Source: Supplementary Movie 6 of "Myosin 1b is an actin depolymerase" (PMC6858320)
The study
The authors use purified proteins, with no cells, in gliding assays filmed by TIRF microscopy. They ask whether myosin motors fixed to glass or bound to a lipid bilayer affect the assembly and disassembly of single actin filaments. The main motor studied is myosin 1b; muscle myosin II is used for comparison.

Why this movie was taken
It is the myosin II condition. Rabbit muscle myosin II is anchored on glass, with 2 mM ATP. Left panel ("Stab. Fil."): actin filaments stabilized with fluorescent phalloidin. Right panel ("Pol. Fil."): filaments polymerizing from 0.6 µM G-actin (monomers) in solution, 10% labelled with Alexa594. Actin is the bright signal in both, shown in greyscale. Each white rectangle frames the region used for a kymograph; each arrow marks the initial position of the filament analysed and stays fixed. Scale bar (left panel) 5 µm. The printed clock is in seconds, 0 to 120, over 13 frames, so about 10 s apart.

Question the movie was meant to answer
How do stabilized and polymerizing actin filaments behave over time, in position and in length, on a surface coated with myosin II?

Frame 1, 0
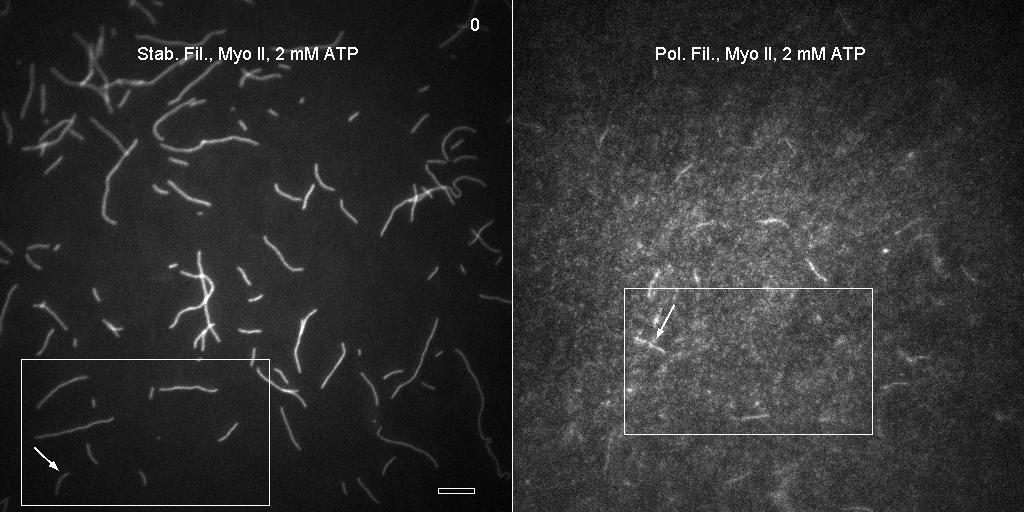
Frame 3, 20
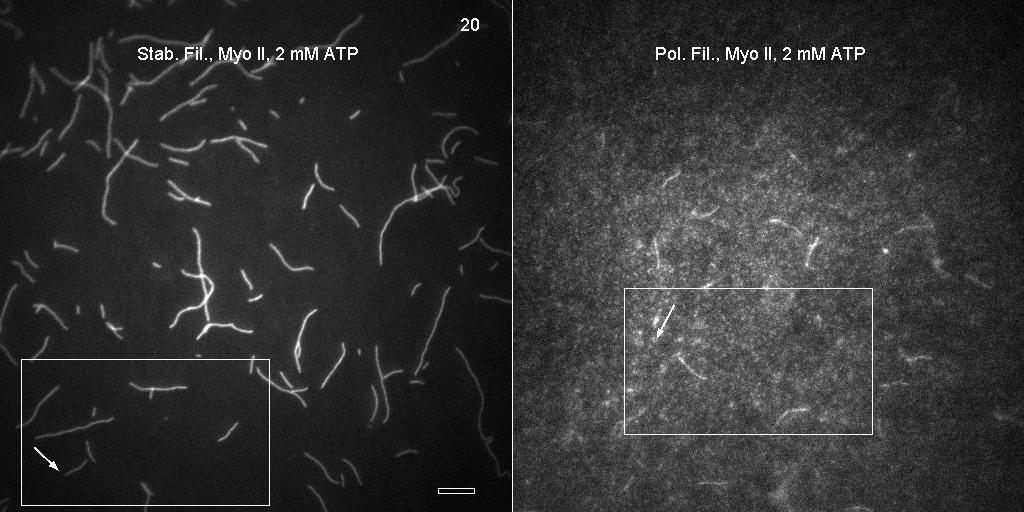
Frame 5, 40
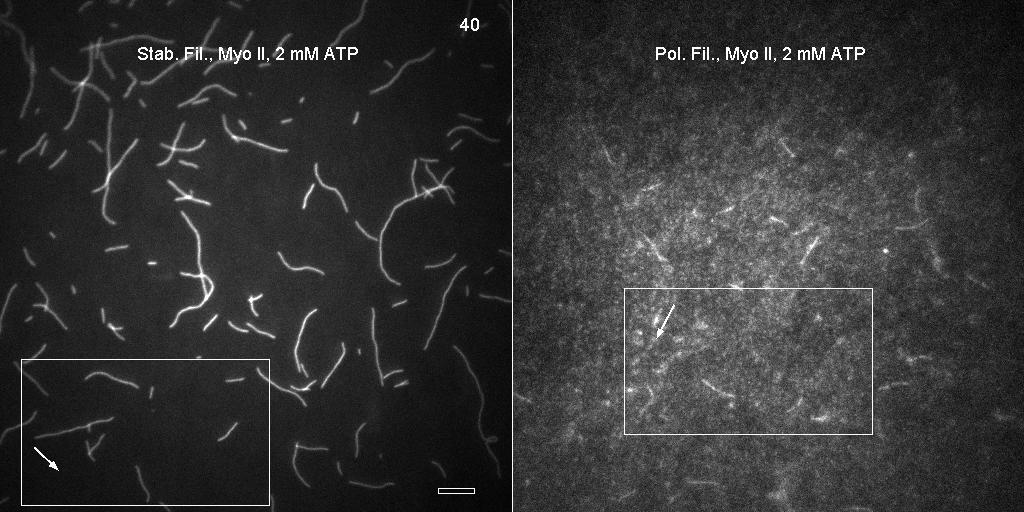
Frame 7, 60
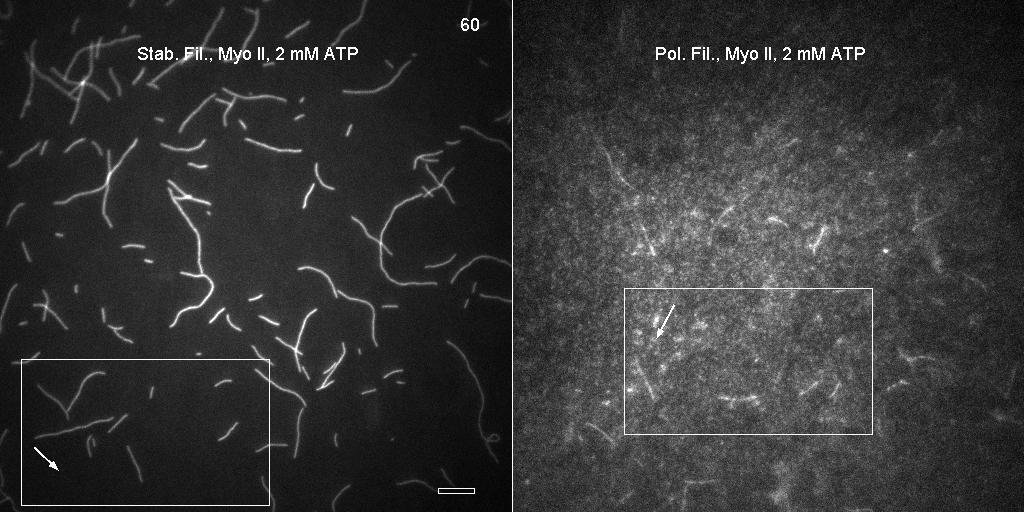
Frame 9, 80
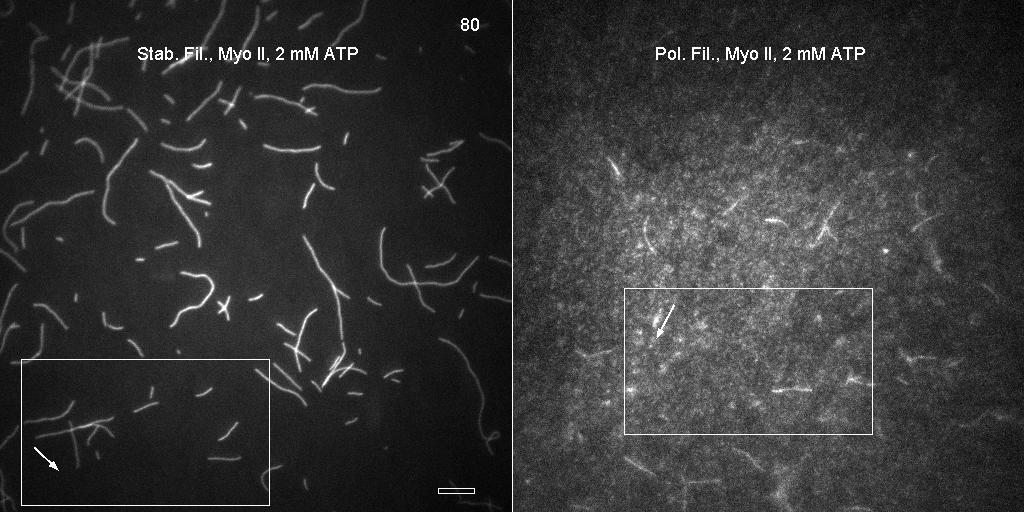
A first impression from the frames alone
Gliding speed may depend on place: two filaments exchange speeds as they exchange regions. Seen in the contact sheets, as rough estimates: the 7 µm filament that later enters the cluster creeps at about 0.05-0.1 µm/s in the centre for the first 30 s. It then accelerates on its way to the lower right, reaching roughly 0.4 µm/s by clock 80. The roughly 10 µm filament it meets head-on does the reverse: it runs at about 0.4-0.5 µm/s before and during the pass, then at only about 0.2 µm/s from clock 90 in the upper centre. Other filaments in the centre are also slow at about 0.1 µm/s, including the long one crossing the curved filament and the one above it that slides away from its held neighbour. Several at the dimmer edges run at 0.3 µm/s or more. In the polymerizing panel, several filaments that barely move lie in the brightest haze, while the arrowed mobile one travels in the dimmer lower part. The notes treat speed variation as temporal. Inference: the surface may carry a map of motor activity, from uneven active-head density, local inactive heads or light damage where TIRF excitation is strongest. Held filaments also occur in dim regions, so brightness alone cannot explain holding.

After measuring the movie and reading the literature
Possibly more stuck filaments centrally; no speed map
On one myosin II surface, actin filaments seemed to be stuck more often in the brightly lit centre, but the speed of those that moved varied from moment to moment without a clear link to place or light.

Does actin gliding on glass-bound muscle myosin depend on place? The first reader saw two filaments apparently swap speeds as they swapped regions. What cannot be tested comes first: myosin was not imaged, its density is not reported, and this is the only myosin II stabilized field, so any cause is inference.

The two filaments behave roughly as described. The 7 µm one creeps at 0.04-0.22 µm/s until frame 8, then jumps at 0.47 µm/s. The longer one reaches about 0.5 µm/s around the encounter and then falls to 0.2 µm/s in the upper centre. But the long one had already been slow, at 0.1-0.3 µm/s, in the dimmer right side. Over frames 7-8 both shared a stretch of path at speeds about threefold apart. A map of place alone does not easily give that, although their bodies overlapped only in part.

Pooling 54 mobile tracks, neighbours do not predict speed, and filaments do not change speed with background as they travel. Consecutive steps of one filament differ by 1.74-fold, about the same as any two steps (1.79-fold). The variation is mainly temporal. The neighbour test recovers an injected patchy map in 88% of runs, but a halving confined to the centre in only 35%. The background test finds that halving in 84% of runs and a one-third slowing in 48%. Several trends lean towards a slower centre at p = 0.05-0.08. A mild speed effect therefore stays open.

Holding is more suggestive. By tracks, 22 of 35 in the bright centre are held against 16 of 55 elsewhere, or 19 of 32 against 14 of 53 after merging repeats. Snapshot counts and longer tracks lean the same way or show nothing, and none is significant. Without tracking, the static fraction rises from 0.50 to 0.73 with brightness, and equal-width masks keep the rise (CI of the difference 0.03-0.28). The motor-free panel shows no such gradient. It is present at the start and does not grow in two minutes, against damage building up during recording. Four Myo1b panels do not clearly repeat it, but they use another motor. Earlier exposure and uneven coating cannot be separated.

In the polymerizing panel the contrast is weak: the arrowed mobile filament begins in bright haze, and still objects lie in dim parts.

The paper plots the speed spread, not location, and analyses only filaments moving throughout. Slow and stopped phases from random myosin distribution and dead heads as obstacles are known.

Conclusion: no speed map is established; a central excess of held filaments is likely but not secure in this single field. The likeliest cause, by inference, is ordinary unevenness of the motor coat.

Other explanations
1. Stationary speed map for moving filaments (the reader's idea), about 17%. For: central ROI median 0.10 against lower-right 0.19 µm/s (10 tracks each); the borderline trends above; the short filament's own speed correlates with background at -0.92 (8 points, driven by one jump). Against: long filament -0.06 (10 points); no neighbour prediction, no within-filament effect; conflicting speeds on one path. A mild or centre-only map could be missed.

2. Light damage where TIRF is strongest, about 12%. For: the illumination centre is among the best-fitting bump centres for track speed (top 0.6% of a grid); mobile steps in Movie 1a are slower where bright. Against: present at the first frames and no growth over 120 s; 1a is not significant by track, and 2d has the opposite sign; the static-fraction peak (x 170-200, y 230) is offset from the illumination maximum (204, 285), 0.73 against 0.70. Exposure before frame 1 is unknown.

3. Tracking or detection artefact, about 6%. For: the snapshot and long-track counts lose significance. Against: motor-free control has no gradient, and equal-width masks keep it.

4. Filament encounter causes the jump: one event, untestable.

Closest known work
Nearest: PMC6445948 (opened, passages). It states that random myosin distribution makes actin sliding heterogeneous, with phases of reduced, zero and more variable velocity. Same behaviour and cause; the passages read have no map of place or light. What is left as new is only a possible held-filament gradient in one field.
PMC6494787 (opened, passages): ATP-insensitive 'dead' HMM heads are obstacles; removing or blocking them raises the motile fraction. Same mechanism; compares preparations, not places.
PMC5524339 (opened, passages): non-motile mutant myosin causes pauses alternating with a relatively constant moving speed. Same intermittency; deliberate mixture.
PMC3424228 (not opened; abstract opening): theory of motor number and stepping.
No paper mapping gliding speed against excitation light was found in eight searches; weak evidence of absence.

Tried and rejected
- Phase-correlation drift check was uninformative (locked to fixed overlays); several filaments stay within about 0.02 µm per s for up to 13 frames, so no visible drift.
- A control-movie run gave no output; replaced by a check.
- Gradual acceleration of the 7 µm filament throughout: mostly one jump.
- Slowing with time: speed against time rho 0.05, p = 0.48.
- Stable filament identity: between-track share of variance about 0.
- Filament length: rho 0.16, p = 0.03 over all lengths, but -0.02 for 3 µm or more.
- Mask width growing with brightness as the cause of the static gradient: gradient kept with equal-width masks.
- Snapshot counts as confirmation of the held excess: did not reach significance.
- Polymerizing panel: contrast too low for automatic tracking.

